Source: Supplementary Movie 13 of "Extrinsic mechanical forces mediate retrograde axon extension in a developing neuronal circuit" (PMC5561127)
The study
The authors film the zebrafish olfactory placode, a cluster of sensory neurons beside the brain, while it takes shape (12 to 24 somites). They ask how its cells move, how their first axons form, and what drives each process.

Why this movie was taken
It tests the role of microtubules and axons in placode cell movement. The embryo expresses ngn1:gfp mosaically (green; early-born placode neurons and some brain cells, so single cell shapes can be seen) and was treated from 12 somites with colcemid, which perturbs microtubule polymerisation. Left panel: GFP with tracks; right panel: the same tracks alone. Yellow tracks: two anterior cells; magenta tracks: cells in the placode centre. The dashed line is most likely the brain surface, as in the paper's other images, with brain on the left, placode on the right and anterior up (inferred). Dorsal view, live confocal or multiphoton imaging at about 22 °C, 10 min between frames; printed clock 0 to 510 min. Scale bar probably 20 µm (value from the matching figure).

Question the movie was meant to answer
What shapes do placode cells have, and how do they move, when microtubules are perturbed?

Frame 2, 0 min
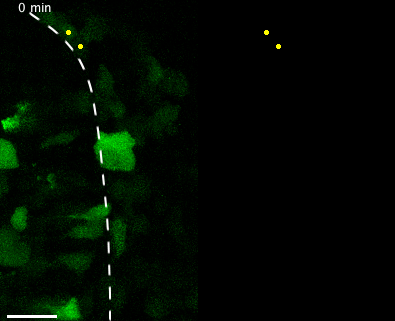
The olfactory placode is assembling beside the brain at about 12 somites, and its early-born neurons still lie along the brain surface without visible axons. Mosaic ngn1:gfp reports neurogenic cells and fills their cytoplasm, so individual outlines show; varying brightness probably reflects different reporter levels or depth.

In normal zebrafish embryos, placode cells converge from anterior and posterior toward the placode centre, and cell bodies then shift laterally, away from the brain. First axons can lengthen as the cell body moves off while the axon tip stays attached near the brain. Microtubules could matter twice here, as the structural core of axons and as part of the machinery that moves the cell body and nucleus. Colcemid blocks their polymerisation, and would also arrest dividing cells in mitosis, so it asks whether cells can still move, and in which direction, without normal microtubules or axons.

At this start point, two dim anterior cells, the tracked pair, sit against the brain's curved front. Centrally, two bright, blocky, tightly apposed cells abut the brain surface, while a posterior placode cell is elongated along it. Several brain cells remain stretched across the neuroepithelium, one with a tapering process, so the drug has not visibly collapsed their shape. No movement can be judged yet.

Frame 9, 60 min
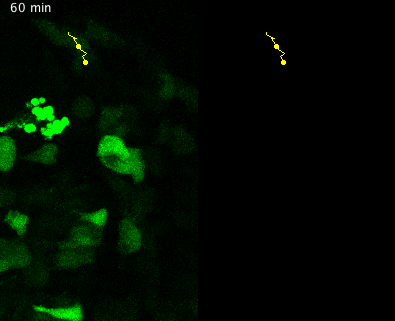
The anterior placode cells are still converging toward the placode centre despite colcemid. Both tracked cells advance posteriorly along the brain surface and drift slightly laterally, gaining about 7 µm in the hour if the bar is 20 µm. The brain cells nearby show no matching shift, so this is not whole-embryo drift. If microtubules are already depolymerised, actomyosin contractility or pushing by neighbours could supply the force; the movie cannot yet separate these.

The central pair reshapes: the anterior cell rounds up against the brain while its partner extends laterally and posteriorly, ending in a short blunt protrusion rather than an axon. The posterior placode cell becomes plumper and shifts a few micrometres away from the brain, an early hint that lateral movement also persists.

In the brain, one bright cell compacts by 20 min and breaks into round bodies by 40 min, which then scatter. This is probably apoptosis, perhaps drug-related, though developmental death is possible. Other brain cells keep tapered processes.

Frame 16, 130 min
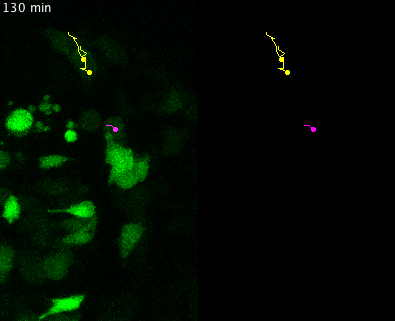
The placode cells keep moving under colcemid, and lateral movement is now clearest in the centre. A dim central cell, still angular at 60 min, rounds up by about 90 min and then, tracked from 110 min, shifts about 3-4 µm away from the brain in 20 min with no visible axon. A second dim round cell nearer the brain, whose identity is uncertain, moves about 5 µm posteriorly. The bright pair also shifts a few micrometres laterally, while blunt lobes and a brief thin spike come and go. Such protrusions suggest that cortical actin remains active, though neighbours could be pulling or pushing the cell bodies.

The anterior pair still converges, but haltingly: each cell gains roughly 4-6 µm in 70 min, with small reversals. The posterior cell narrows along the brain, then widens again; by 130 min it keeps its earlier lateral gain of about 5 µm but has not added to it.

In the brain, the apoptotic bodies dim and thin out, probably through clearance or degradation. A nearby bright cell rounds up by 130 min, perhaps entering mitosis, while another keeps a thin process toward the brain interior, showing that not every fine extension is lost.

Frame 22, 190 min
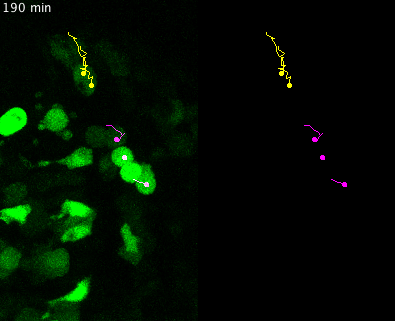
The central placode cells still move laterally without a visible axon, but in bursts. The posterior bright cell rounds up by 150 min and shifts about 6 µm away from the brain between 140 and 170 min, then stalls. The dim tracked cell moves laterally until about 160 min, then back toward the brain and posteriorly, so its lateral gain is largely not sustained.

The other bright outline is angular and spiky at 150 min, a smoother elongated body with one thin spike at 160, and two smooth, apposed round cells at 170. This could be a division, but each round body is about as wide as its undivided neighbours (8-9 µm), so two overlapping cells rounding apart is at least as likely. A true division would mean enough microtubules survived to build a spindle. Loss of the angular outlines fits high cortical tension; in cultured breast cancer cells, microtubule depolymerisation releases GEF-H1, activates RhoA and rounds the cells through Rho-kinase (PMC7399486).

The anterior pair continues posteriorly, about 5 µm each. In the brain, the rounded cell stays undivided, compatible with mitotic arrest but not proof, while a neighbour lengthens its thin process.

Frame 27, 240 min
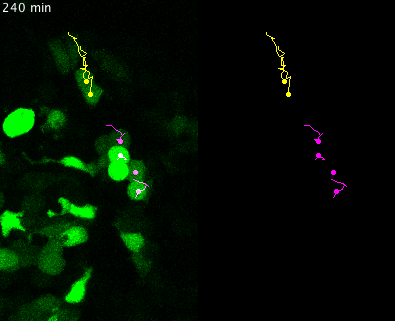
Several central placode cells are losing the lateral displacement they had gained, while anterior convergence continues under colcemid. The posterior tracked central cell holds close to its most lateral point, reached at about 170 min, until 190-200 min, then moves about 4 µm back toward the brain and posteriorly by 230 min before recovering slightly. The bright round pair pivots into line with the brain surface, its posterior member shifting roughly 4-5 µm brainward, while the dim tracked cell gains only about 1.5 µm laterally. These cells stay smooth and round, without visible axons, fitting high cortical tension and displacement by neighbours rather than sustained crawling, though the force is unresolved.

The pair's unequal GFP and persistent roundness fit two rounded, unrelated cells better than sisters of a recent division, but do not settle it.

Each anterior cell advances about 3-4 µm. The leading cell extends a short posterior point around 210-220 min, then blunts, suggesting a transient protrusion.

In the brain, one cell stretches into a spindle with processes at both ends, so elongation and fine processes remain possible in drug-treated tissue, probably through residual microtubules or actin.

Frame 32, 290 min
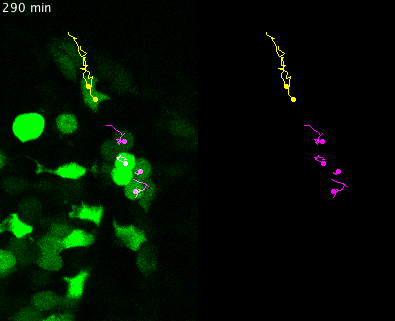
The central placode cells have largely stopped moving laterally on their own. Their apparent shift of about 2 µm away from the brain comes mostly between 280 and 290 min, when nearby brain cells shift the same way, so tissue drift probably explains it. The most posterior tracked cell stays nearly in place. The bright pair pivots but remains smooth, round and without visible axons; persistent rounding fits high cortical tension or mitotic arrest.

The anterior cells advance about 2-3 µm posteriorly, but neighbouring brain cells move posteriorly too, so convergence relative to the brain has slowed or stalled.

The lead anterior cell maintains a pointed lateral protrusion from 250 min, and the posterior placode cell spreads into an angular shape with pointed corners. Actin-based protrusion probably persists, without building an axon or carrying the cell body far.

In the brain, the spindle-shaped cell rounds briefly at 250 min, then re-elongates as its inward process shortens and thickens. The large rounded cell remains undivided.

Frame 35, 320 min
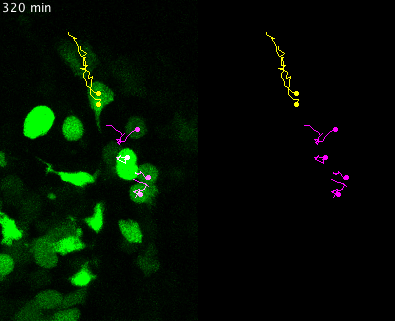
One central placode cell resumes lateral movement without a visible axon, so the apparent arrest at 290 min was only a pause for this cell. The dim round cell moves about 7 µm laterally and anteriorly, fastest at 300-310 min, and separates from the bright pair. The brain cells nearby shift about 2.5-4 µm laterally, one also posteriorly and the other anteriorly, so drift explains only part of its path. With no visible leading process, it is probably being carried or squeezed by unlabelled neighbours. The other central cells stay rounded and shift about 1-4 µm, mostly laterally.

At the front, the trailing anterior cell shifts about 4 µm laterally, toward the side where the pair had been protruding, and a thin, tapered process grows toward the placode centre, visible by 310 min and longer at 320. It may be a leading protrusion or an early neurite, built on actin or residual microtubules; the pair's posterior advance of 2-3 µm barely exceeds drift. The posterior placode cell instead loses its pointed corner and compacts, while a nearby brain cell retracts its medial process.

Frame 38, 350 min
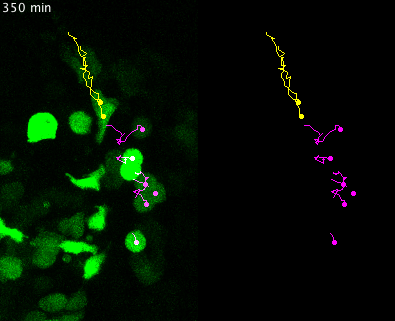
The anterior placode cells resume convergence under colcemid, advancing about 3-4 µm posteriorly, mostly by 340 min, before nearly stopping. Brain cells beside them show no consistent posterior shift, so drift does not explain this. The tapered process broadens at 340 min as the body moves up, then narrows again, its tip keeping roughly constant distance ahead. This fits a leading protrusion better than an axon left behind by a retreating cell body.

In the centre, the dim cell's lateral burst has ended, and it and the bright pair shift only 1-2 µm laterally, comparable to nearby brain cells. The posterior cluster moves 2-4 µm posteriorly, still without visible axons. The angular posterior placode cell becomes spherical by 330 min, then moves about 3 µm posteriorly, away from the centre; cortical tension or mitotic entry could explain the rounding.

In the brain, the large round cell becomes flat-sided without dividing, perhaps exiting mitotic arrest, while the spindle-shaped cell bends and extends a process toward the placode.

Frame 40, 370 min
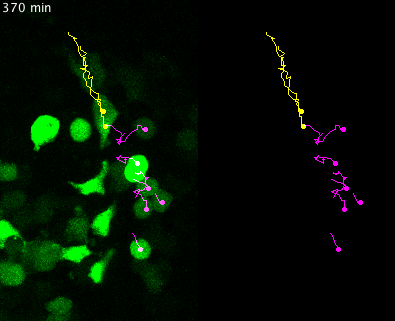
The placode cells are now carried mostly with the surrounding tissue, and active convergence is weak. The anterior pair moves about 3.5-4 µm posteriorly, but nearby brain cells shift roughly 1-3 µm the same way, leaving only a small advance of its own. Its process blunts at 360 min while the bodies move up, then tapers again by 370 min. The tip advances less than the bodies, again fitting a labile protrusion rather than a growing axon.

Most central cells shift laterally and posteriorly with no clear direction of their own. The most lateral cell of the posterior cluster moves about 4.5 µm and begins to separate from its neighbours, still round and without a visible axon. The bright pair presses together, or overlaps in depth, into one smooth outline. The posterior placode cell stays spherical while it shifts about 3 µm posteriorly.

In the brain, the large cell pushes out a short bulb-tipped process, probably a bleb; blebbing fits high cortical contractility and does not show whether the cell is in mitotic arrest. Three cells near the placode grow or sharpen tapered processes toward it, so colcemid has not abolished polarised extension, whether through actin or residual microtubules.

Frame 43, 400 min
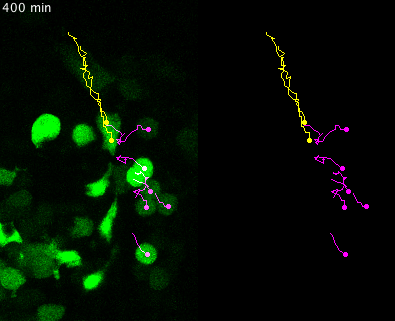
The anterior placode cells regain active convergence without normal microtubules. They advance about 4.5-5.5 µm posteriorly and slightly laterally, while the nearest brain cell shifts about 2 µm and its larger neighbour hardly moves. The pair advances alternately, the leading cell by 380 min, the trailing one by 390 min and both by 400 min. Their tapered process blunts and re-sharpens as the bodies gain on its tip, again resembling a protrusion more than a fixed axon.

Central cells stay round without visible axons. The lateral member of the bright pair and the outermost posterior-cluster cell move about 3 µm laterally and posteriorly, somewhat beyond drift, while other central cells move about 1 µm. The pair separates into two outlines, so their earlier merging was only contact or overlap. The spherical posterior placode cell moves about 3 µm, still away from the centre.

In the brain, one cell loses its medial process, another lengthens, and a third rounds up, then shows a long faint process by 400 min. This rapid remodelling is compatible with actin-driven extension, but neither actin nor microtubules is labelled here, so residual microtubules could contribute.

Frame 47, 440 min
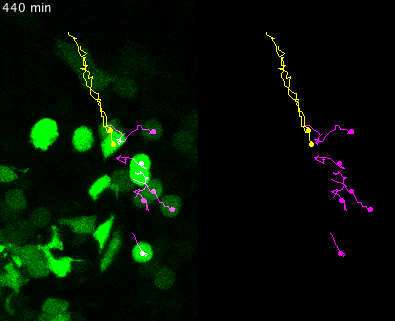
Convergence of the anterior placode cells is slowing as they compact near the placode centre. The trailing cell moves about 3 µm posteriorly and closes on its partner, whose roughly 1.5-2 µm advance barely exceeds the drift of nearby brain cells. Their tapered process rounds into a lobe by 410-420 min, then becomes a broad wedge, again behaving like a labile protrusion rather than an axon.

The central cells remain round without visible axons and no longer share one direction. The bright pair swings back into line with the brain surface, and a posterior-cluster cell reverses about 3 µm anteriorly, against brain drift, while the outermost cells gain about 2 µm laterally. Neighbour rearrangement could explain this. The spherical posterior cell's outward movement also partly reverses, about 2 µm brainward.

In the brain, one cell's body spreads forward along its faint process, becoming a spindle displaced by more than 10 µm. Normal microtubules are probably not essential for such body movement, although residual ones could help. The large rounded cell's brief bleb at 430 min fits active cortical contractility.

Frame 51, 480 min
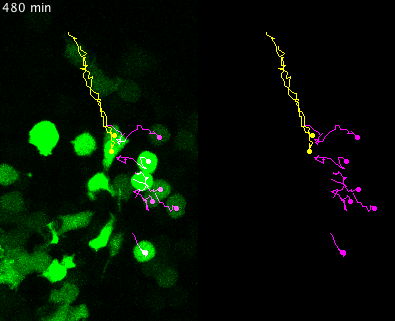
The central placode cells resume lateral movement under colcemid, this time more together. The dim anterior member, the upper bright cell and two posterior-cluster cells each gain roughly 2.5-3.5 µm away from the brain, while nearby brain cells gain about 1 µm or less laterally. Their bodies stay round without visible axons, so axon growth is probably not what moves them; pulling or pushing by neighbours remains plausible. The bright pair separates into two spheres again, and the spherical posterior cell shifts only about 1 µm.

In the anterior pair, the leading cell extends a slender process posteriorly by 460-470 min, its tip meeting or overlapping a bright brain cell by 470 while its body slips back slightly; the body then moves into the thickening base by 480 min. This sequence fits a protrusion preceding body movement, although the net advance of about 3 µm only slightly exceeds drift. Near the brain surface, a separate thin process of uncertain origin lengthens.

The large brain cell blebs repeatedly, consistent with high cortical contractility, and the bright brain cell touched by the process arches between two processes of its own.

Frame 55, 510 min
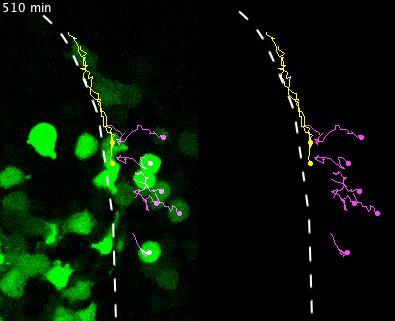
The anterior placode cells finish with another burst of convergence under colcemid. The leading cell advances about 5 µm posteriorly, mostly between 490 and 500 min, and its front end now broadly meets or overlaps the bright arched cell. The trailing cell gains about 3 µm and extends a blunt lateral protrusion. Central cells stay round without visible axons, shifting only 1-2 µm laterally, close to brain drift.

A thin process briefly seems to bridge the arched cell and a spindle-shaped cell behind it, then the link is lost and the spindle's body compacts. Both cells lie at the brain surface line; the arched one can be followed back to a cell with a process pointing inward, about 9 µm inside that line at 190 min, so it is probably a brain cell that has come to the surface.

Over the movie, the tracks separate two movements: sustained anterior convergence along the brain surface and a halting lateral shift in the centre. Normal microtubules and visible axons therefore seem dispensable for both. Actomyosin or neighbouring tissues probably supply force, although residual microtubules remain possible and no untreated embryo is shown for comparing speed.

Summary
Placode cells assembled along two paths, and both continued under colcemid. From 0 to 510 min the two anterior cells advanced along the brain surface by about 45 µm posteriorly (if the bar is 20 µm), pausing near 290 and 370 min and surging near 400 and 500 min. From about 310 min they carried a process that repeatedly shortened and re-sharpened. Central cells moved away from the brain more haltingly, with some early gains partly lost by 240 min. The dim central cell resumed at 300-320 min, and several cells moved laterally together at 440-480 min. Tracked central cells ended roughly 7-23 µm lateral to where their tracks began, whereas the drawn brain surface shifted only about 2 µm beside them. Two brain cells moved about 12 µm laterally after 190 min, toward that surface, so they do not measure surface drift alone, and comparison with them may understate placode movement. The force probably comes from actomyosin within placode cells, surrounding tissues, or both; this movie cannot separate them.

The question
Central placode cells are mostly round and smooth, without visible axons, from about 170-190 min onward, and still move laterally (320, 400 and 510 min). In the paper's Movie 12 (laser ablation of one axon during lateral movement), central neurons filled with GFP are oval or teardrop-shaped and many thin axons run to the brain, so the reporter can show axons and their absence here is probably real, although dim ones could be missed. The anterior pair is less rounded, with a tapered, labile process (320 and 400 min), and still converges along the brain surface, in the same direction as the placode front in untreated Movie 2. Normal microtubules and an axon therefore seem dispensable for both movements. The movie answers clearly for shape and direction in these cells, but only partly for the role of microtubules: few cells are labelled, microtubules are not shown, and speed needs tracked cells in matched untreated embryos.

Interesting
First, cells round up one by one, not together: dim cells by 30 and 90 min, the bright central ones by 150-170 min and the posterior one within about 20 min, by 330 min. The tracked spheres never visibly re-elongate or divide, while the anterior pair and several brain cells keep processes. Such staggered, lasting rounding fits mitotic arrest, but RhoA activation after microtubule loss (known in cultured cells, PMC7399486) could also do it. The timing is clear, its cause uncertain. Phospho-histone H3 or a chromatin reporter, with tubulin staining and Rho-kinase inhibition, would distinguish these.

Second, the leading anterior cell's process extends and its body then moves into the thickened base (460-480 min). It may be an actin-based leading protrusion that guides or pulls the body. An untreated front cell in Movie 2 also tapers toward the placode, so the process need not be a drug effect. Yet a dim round cell without a visible process, of uncertain identity, moved about 17 µm posteriorly between 30 and 270 min, so a process may not be needed. I am moderately confident of the sequence, not of its function. Mosaic LifeAct imaging and laser cutting of the process would test it.

Third, the tracked posterior placode cell, which the authors colour with the central cells, does not converge anteriorly: from 330 min it moves about 7 µm laterally and 8 µm posteriorly. This need not be a drug effect, because the posterior end of the untreated placode in Movie 2 shows no obvious anterior shift either. One cell makes this weak; tracking many posterior cells in treated and control embryos would decide.

